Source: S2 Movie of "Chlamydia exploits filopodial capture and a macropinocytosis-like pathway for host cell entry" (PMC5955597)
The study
The authors ask how Chlamydia trachomatis elementary bodies (EBs, the infectious extracellular form, about 400 nm across) get into non-phagocytic human cells, and which host membrane, actin and endocytic signalling factors take part. They use inhibitors, fluorescent reporters, knockdown or knockout cells and microscopy.

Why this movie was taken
It is the live-imaging part of a test of sorting nexins, proteins with phosphoinositide-binding PX and BAR domains. Cultured human RPE1 cells (retinal pigment epithelium) were transfected with GFP-SNX9 (green, shows where this SNX9 fusion is) and infected 18 h later with C. trachomatis LGV2 EBs labelled with the dye CMTR (red). Cells expressing low levels were used. Cells were kept at 37°C for 15 min before imaging. Single panel, confocal z-stacks, probably shown as maximum projections. The movie caption says one stack every 49 s for 16 min, but the file has 100 frames and the related figure says every 10 s for 15 min, so about 10 s per frame is more likely. No clock or scale bar is visible in the frames supplied.

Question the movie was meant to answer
Does the distribution of GFP-SNX9 change near a cell-associated EB during early infection, and if so where, when and for how long?

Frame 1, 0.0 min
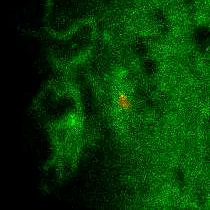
An RPE1 cell is meeting a Chlamydia EB at its thin, ruffled margin, and the question is whether the host sends SNX9 to that spot. SNX9 is largely a cytosolic protein; from other work, its PX-BAR module binds phosphoinositides on curved membrane, while its SH3 domain recruits dynamin and N-WASP, coupling membrane bending and scission to Arp2/3-driven actin assembly. EBs bind surface receptors and inject effectors that stimulate actin remodelling, so SNX9 could plausibly help shape or close the membrane around an incoming EB.

At this moment GFP-SNX9 is mostly diffuse, filling the thicker cell body and excluded from rounded spaces that are probably vesicles or organelles. Toward the cell edge it traces curved bands and folds, probably ruffles, where a larger volume of cytoplasm or real membrane binding could raise the signal. The CMTR-labelled EB lies just inward of these folds, within a broad, modestly enriched zone, but no distinct SNX9 ring or cup encloses it. The most concentrated SNX9 patch sits nearer the edge, away from the EB, so local enrichment is not unique to the bacterium. Because a projection collapses depth and the cells were already warmed for 15 min, the EB could be attached outside or already internalised.

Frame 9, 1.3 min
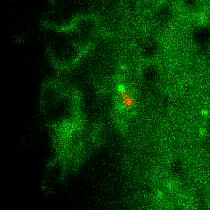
The host cell is now concentrating SNX9 right beside the EB. A weak SNX9 spot appears on the EB's edge-facing flank at about 0.5 min. From about 1 min a second, stronger focus builds at the opposite end of the CMTR signal and is now the most intense SNX9 structure near the bacterium. Such compact growth within tens of seconds suggests recruitment from the cytosol onto membrane, probably through PX-BAR binding to a curved, phosphoinositide-rich patch, where SNX9 could promote actin assembly or membrane closure.

SNX9 still does not surround the EB, so the focus could mark one side of an entry site or a neighbouring endocytic or ruffle-derived structure. The CMTR signal has stretched into a bright body with a fainter extension toward the focus, perhaps two EBs or one shifting during the stack. Small SNX9 puncta also appear deeper in the cell, away from any visible EB, so ordinary SNX9 membrane activity remains an alternative. Meanwhile, the SNX9-rich patch near the margin spreads as the ruffles reshape.

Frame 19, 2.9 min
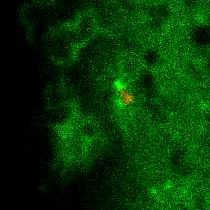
The host cell is sustaining SNX9 recruitment at the EB rather than producing one brief burst. The strong focus beyond the fainter CMTR extension persists throughout and broadens, while SNX9 on the EB's edge-facing flank sharpens into a second focus by about 1.6 min and remains, flickering in strength. SNX9 thus brackets the CMTR signal on two sides, without a closed ring. At clathrin-coated pits SNX9 arrives late: it peaks about 12 s after scission in one study (PMC3062526) and arrives just before dynamin in another (PMC5481832). Persistence beyond 1.5 min therefore fits a larger, continually remodelled membrane site better than a single pit, perhaps with SNX9 exchanging and supporting N-WASP-driven actin assembly.

SNX9 over the main EB body flickers up and down without a lasting rise, so the cell gives no sign yet of wrapping the EB progressively. The EB barely moves, so inward transport is not evident. Meanwhile, the marginal ruffles fold and partly disperse. Two SNX9 puncta deeper in the cell, with no visible EB, fluctuate but also last through most of the interval, so persistence alone does not mark a bacterial entry site; the EB-associated pair stands out mainly because its foci are usually stronger.

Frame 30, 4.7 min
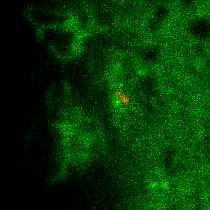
The host cell now dismantles the stronger of the two SNX9 sites while regaining the other. The focus beyond the fainter CMTR extension stays intense until about 4.1 min, shrinks by 4.4 min and is gone at 4.7 min, leaving only a diffuse haze after roughly three and a half minutes. The edge-facing flank focus also sinks close to background at 4.4-4.6 min but is compact again at 4.7 min. Cytosolic SNX9 stays equally bright, so bleaching cannot explain the losses, though movement in depth could. SNX9 probably left the stronger site as phosphoinositides were converted or a curved neck was cut or flattened, while the flank membrane could still reload it; nothing here shows that the EB was sealed inside. The EB persists with little displacement.

A separate SNX9 punctum, between two vesicle-like spaces away from the EB, appears by about 3.4-3.6 min, peaks near 3.9 min, dims at 4.2-4.4 min and is visible again nearby at 4.6-4.7 min. It could be one endocytic site fluctuating or two successive ones. Either way, SNX9 comes and goes over a minute or more at a site with no visible EB.

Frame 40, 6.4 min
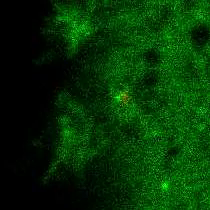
The host cell now holds SNX9 at only one side of the EB. The edge-facing flank focus flickers but stays compact, strong through about 6.0 min and slightly smaller by 6.4 min, almost five minutes after it first sharpened, with one near-loss at 4.4-4.6 min. The opposite focus has not returned. Such persistence suggests a stable phosphoinositide-rich or curved patch, probably with SNX9 molecules exchanging, perhaps an unclosed entry site or a membrane remnant beside an internalised EB. The CMTR extension draws in and the signal dims gradually, then loses more than half its strength between 6.2 and 6.4 min, just as the pattern of the surrounding cytoplasm also changes. A shift in depth explains that last step better than bleaching does. Neither inward transport nor a SNX9 ring is visible.

Of two SNX9 puncta deeper in the cell, one fades by about 5.9 min while its neighbour brightens and lasts throughout, now several minutes old. Long-lived SNX9 foci therefore also form without a visible EB.

At the margin, SNX9 concentrates briefly on a ring-like ruffle at 5.1-5.7 min, then disperses as the ruffle collapses.

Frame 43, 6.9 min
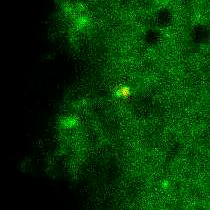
The host cell now shows SNX9 over the EB itself as well as on its flank. At 6.4 min SNX9 was concentrated only on the edge-facing side. By 6.7 min a second SNX9 lobe lies over the EB, joined to the first, and by 6.9 min it overlaps a CMTR signal that has faded further and then more than doubled within one interval of about 10 s. Over the same half minute the vesicle-like spaces, cytoplasmic texture and ruffles also change abruptly, so the part of the cell in view has probably shifted in depth, through cell movement or focus. SNX9 may therefore have been newly recruited to membrane around the EB, as an extending cup or a vacuole membrane would be, or it may already have been there and come into view. That SNX9 brightens before CMTR cannot decide between these, and no ring is resolved. The CMTR rebound shows that bleaching alone did not cause the dimming.

The EB now appears as one compact body, without the strong extension seen before. It and the flank focus lie slightly further along the margin, without clear inward transport. A compact SNX9 patch also appears abruptly in a marginal ruffle, so concurrent SNX9 gain is not confined to the EB. The deeper punctum stays in place and shrinks by 6.9 min.

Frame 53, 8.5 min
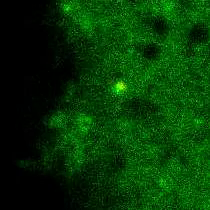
The host cell keeps SNX9 on the EB, so the overlap seen from 6.7 min was more than a flicker. The flank focus weakens slightly around 7.7 min, then SNX9 forms an elongated body running from the flank across the EB, about a quarter brighter at 8.2 min. By 8.5 min it is compact again, with SNX9 and CMTR largely superimposed and total SNX9 back near its 7 min level. SNX9 is thus close to a steady state here, probably with molecules exchanging on membrane next to the EB, either an entry cup or an early vacuole; at about 400 nm, an EB is too small for this image to separate a cup from a complete coat. A much fainter CMTR trace appears on the EB's edge-facing side, perhaps a dim second EB. The EB drifts slightly along the margin, while nearby vesicle-like spaces move the opposite way, so inward transport is still not evident.

Ruffle-associated SNX9 behaves differently: the marginal patch becomes two, the inner one lengthens briefly along a probable fold, and both loosen towards haze by about 8.0 min. The deeper punctum dims to near haze by 8.5 min, but it has kept its place for more than six minutes without a visible EB. The EB site is now the brightest SNX9 structure, not the only lasting one.

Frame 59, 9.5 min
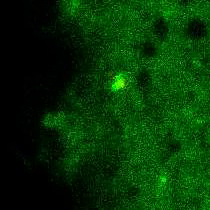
The host cell now loads more SNX9 onto the EB site. SNX9 and CMTR stay superimposed throughout, and from about 8.7 min SNX9 builds up until, by 9.5 min, its total at the site is roughly two-thirds higher and it forms a broader, elongated body reaching from the flank along and slightly beyond the EB, with CMTR strongest on its inward side. Recruitment is probably outpacing loss as phosphoinositide-rich membrane around the EB expands or is remodelled. The asymmetry fits a cup better than an even coat, but a lopsided vacuole or attached tubule could look alike. The EB shifts only slightly along the margin, so sealing and inward transport remain unproven.

A SNX9-excluding space, probably a vesicle or organelle, shrinks and comes to lie just inward of the EB, with no visible fusion.

SNX9 activity continues elsewhere: the inner ruffle patch disperses by 8.8 min, the outer one condenses at 9.1-9.3 min and then loosens, and the compact punctum deeper in the cell strengthens again in the same place, so EB contact is not required for recruitment.

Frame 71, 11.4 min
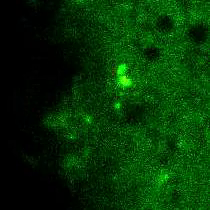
The host cell now builds a second SNX9-rich membrane domain against the EB site, and total SNX9 there at least doubles between 9.5 and about 11.1 min, its highest level so far. A lobe without strong CMTR emerges beside the EB by 9.8 min, becomes distinct by 10.0-10.4 min, and stays joined to the EB-associated lobe through 11.4 min. SNX9 probably coats a tubule, fold or neighbouring vesicle attached to the EB's membrane, where it could recruit dynamin or promote actin assembly. The faint CMTR trace lies at this lobe's edge-facing side, so a second, dim EB is possible. By 11.4 min SNX9 has withdrawn from the edge-facing flank and covers the EB's inward side, which weakens my earlier reading of a cup. The EB shifts inward by less than its apparent width, so internalisation remains unproven.

The vesicle-like space beside the EB moves away after 10.8 min without visible fusion. A CMTR-negative SNX9 punctum arises nearby by 10.4 min and persists, another deeper one lasts only from about 9.6 to 10.3 min, and small puncta form behind the loosening ruffle, probably ordinary endocytic or ruffle-derived sites. The long-lived deeper punctum remains too, more than nine minutes after it first became steady.

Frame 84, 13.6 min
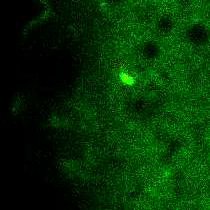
The host cell now loses the second SNX9 domain while keeping SNX9 on the EB. The attached lobe shrinks by 11.9 min and is only haze by 12.1 min, as the EB-associated body broadens slightly. The lobe may have shed SNX9 after scission or flattening, or its membrane may have collapsed into the EB site; no fragment is seen leaving. The faint CMTR trace remains beside its former position, so a second, dim EB that lost its SNX9 is still possible.

SNX9 then stays compact over the main EB, somewhat smaller by 13.6 min. This overlap has lasted about seven minutes, suggesting continued exchange on an entry site or early vacuole. The EB barely moves, so internalisation remains unproven.

The nearby CMTR-negative punctum fades by 12.4 min and is gone by 12.9 min, after roughly two minutes. Deeper in the cell, the long-lived SNX9 punctum gives way to a bright streak at 12.4-12.7 min, perhaps a tubule or fold, which breaks up into weaker spots by 13.2 min. SNX9 therefore reshapes a persistent, EB-free membrane site as well. A new SNX9-lined ruffle appears at the margin by 12.9 min as older ruffle patches disperse.

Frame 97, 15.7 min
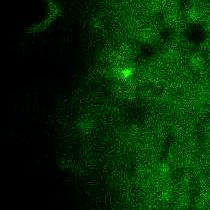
The host cell now sheds much of the SNX9 from the EB site without clearing it. SNX9 forms a narrow, elongated body through 14.2 min, drops to a weak core within broader haze by 14.5-14.7 min, with total SNX9 at the site less than half its 13.6 min level, then partly reloads and ends as a smaller focus at 15.7 min. The surrounding cytosol stays similarly bright, so bleaching alone cannot explain the drop, though a depth change could contribute. SNX9 is probably still exchanging on a shrinking patch of curved or phosphoinositide-rich membrane. CMTR shows through at 14.7-15.0 min and is faint at the end, but it still lies within the last SNX9 focus.

The cell margin also thins or draws in towards the EB site, while the EB itself moves along the margin rather than deeper into the cell. A neighbouring SNX9-excluding space extends toward the site at 14.2-14.7 min and then rounds up, without visible fusion. Brief SNX9 puncta also appear away from the EB, one at 14.0-14.7 min and a brighter one near the margin at 14.9-15.5 min.

SNX9 thus lingered at the EB site for most of the movie, but neither closure nor internalisation is demonstrated.

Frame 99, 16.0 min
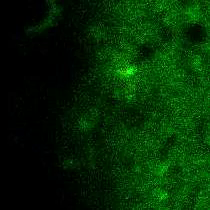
The host cell still keeps SNX9 at the EB site as the movie ends, so the decline seen by 14.7 min was not final clearance. The compact focus narrows slightly at 15.8 min, then lengthens toward the cell edge by 16.0 min. Faint CMTR remains within or beside this focus, slightly toward its edge-facing side, so the remaining SNX9 probably still lies against the EB. SNX9 is probably still exchanging on a curved or phosphoinositide-rich patch beside the EB, perhaps an entry site or an early vacuole. CMTR is now too weak, only about twice the stray signal elsewhere, to trace the EB's outline or show whether it is enclosed.

Deeper in the cell, one CMTR-negative SNX9 punctum sharpens at 15.8 min and loosens by 16.0 min, again fitting ordinary endocytic activity. The EB site thus stands out by how much SNX9 it gathered and by lasting to the end, not by being the only place where SNX9 gathers or persists.

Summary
SNX9 cycles between the cytosol and membrane. From other work, its PX-BAR module binds curved, phosphoinositide-rich membrane and its SH3 domain recruits dynamin and N-WASP. At 0.0 min the host cell had no distinct SNX9 structure on the EB. Foci formed beside it from about 0.5-1 min and bracketed it from 1.6 min. The stronger one was lost by 4.7 min, while the edge-facing one nearly vanished at 4.4-4.6 min and recovered. From 6.7 min SNX9 lay over the EB, but the whole view changed abruptly at 6.2-6.9 min, so a depth shift may have revealed part of this. SNX9 at the site held roughly steady to 8.5 min and then at least tripled to a peak near 11-12 min, including a second, CMTR-poor lobe that was lost by 12.1 min. It fell sharply by 14.5-14.7 min, partly recovered, and remained beside faint CMTR at 16.0 min. The EB site drifted along the margin over several of its apparent widths, not in step with nearby vesicle-like spaces and with little inward movement, while the ruffled margin collapsed and drew in toward it. SNX9 also gathered in ruffles and at puncta without a visible EB, one of them for about ten minutes. Probably the cell repeatedly remodelled membrane at the EB.

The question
The movie answers partly. GFP-SNX9 does redistribute near this EB: it is diffuse at 0.0 min, lies on one flank at 4.7 min, overlaps CMTR at 8.5 min, forms two joined lobes at 11.4 min and remains as an elongated focus at 16.0 min. Enrichment began within about 1 min and continued, with fluctuations, to the end, so its full duration is unknown. These times assume about 10 s per frame; the paper's other movie has 20 frames, which suits 49 s over 16 min, so the two captions' intervals may be exchanged. Whether SNX9 acts at entry is not answered: the EB may already have been inside after the 15 min warming, no ring or closure was resolved, CMTR faded, and this is one site without a membrane marker, cytosolic GFP control or loss of function. Persistence alone is not specific, since an EB-free site also lasted.

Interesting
1. The EB site gained and lost SNX9 on a scale of minutes: a near-loss at 4.4-4.6 min, a rise from about 8.7 min to a peak near 11-12 min, and a fall by 14.5-14.7 min. This could reflect changing phosphoinositide synthesis and turnover. I am fairly sure of the late rise and fall, less sure of the jump at 6.7-6.9 min, and unsure of the cause. Photobleaching recovery and phosphoinositide sensors, with a cytosolic fluorescent control and full depth stacks, would test it.

2. A second SNX9 lobe joined the EB site from 9.8 min until its loss by 12.1 min (clear at 11.4 min), with a faint CMTR trace beside it that was there before the lobe and outlasted it. It could be a tubule, an attached vesicle or a dim second EB. I am confident of the lobe, not its identity. Correlative electron microscopy, a membrane dye and dynamin-2 imaging would separate these.

3. A SNX9 punctum deeper in the cell, with no visible EB, kept its place from about 1.8 to 11.6 min and then gave way to a streak at 12.4-12.7 min. It could be a stable clathrin plaque, a macropinosome or an undyed EB, or result from extra SNX9; I am confident it lasted, not what it is. Imaging many EB and EB-free sites with clathrin and actin reporters, plus extracellular-EB antibody staining, would show whether the EB site differs in more than brightness.

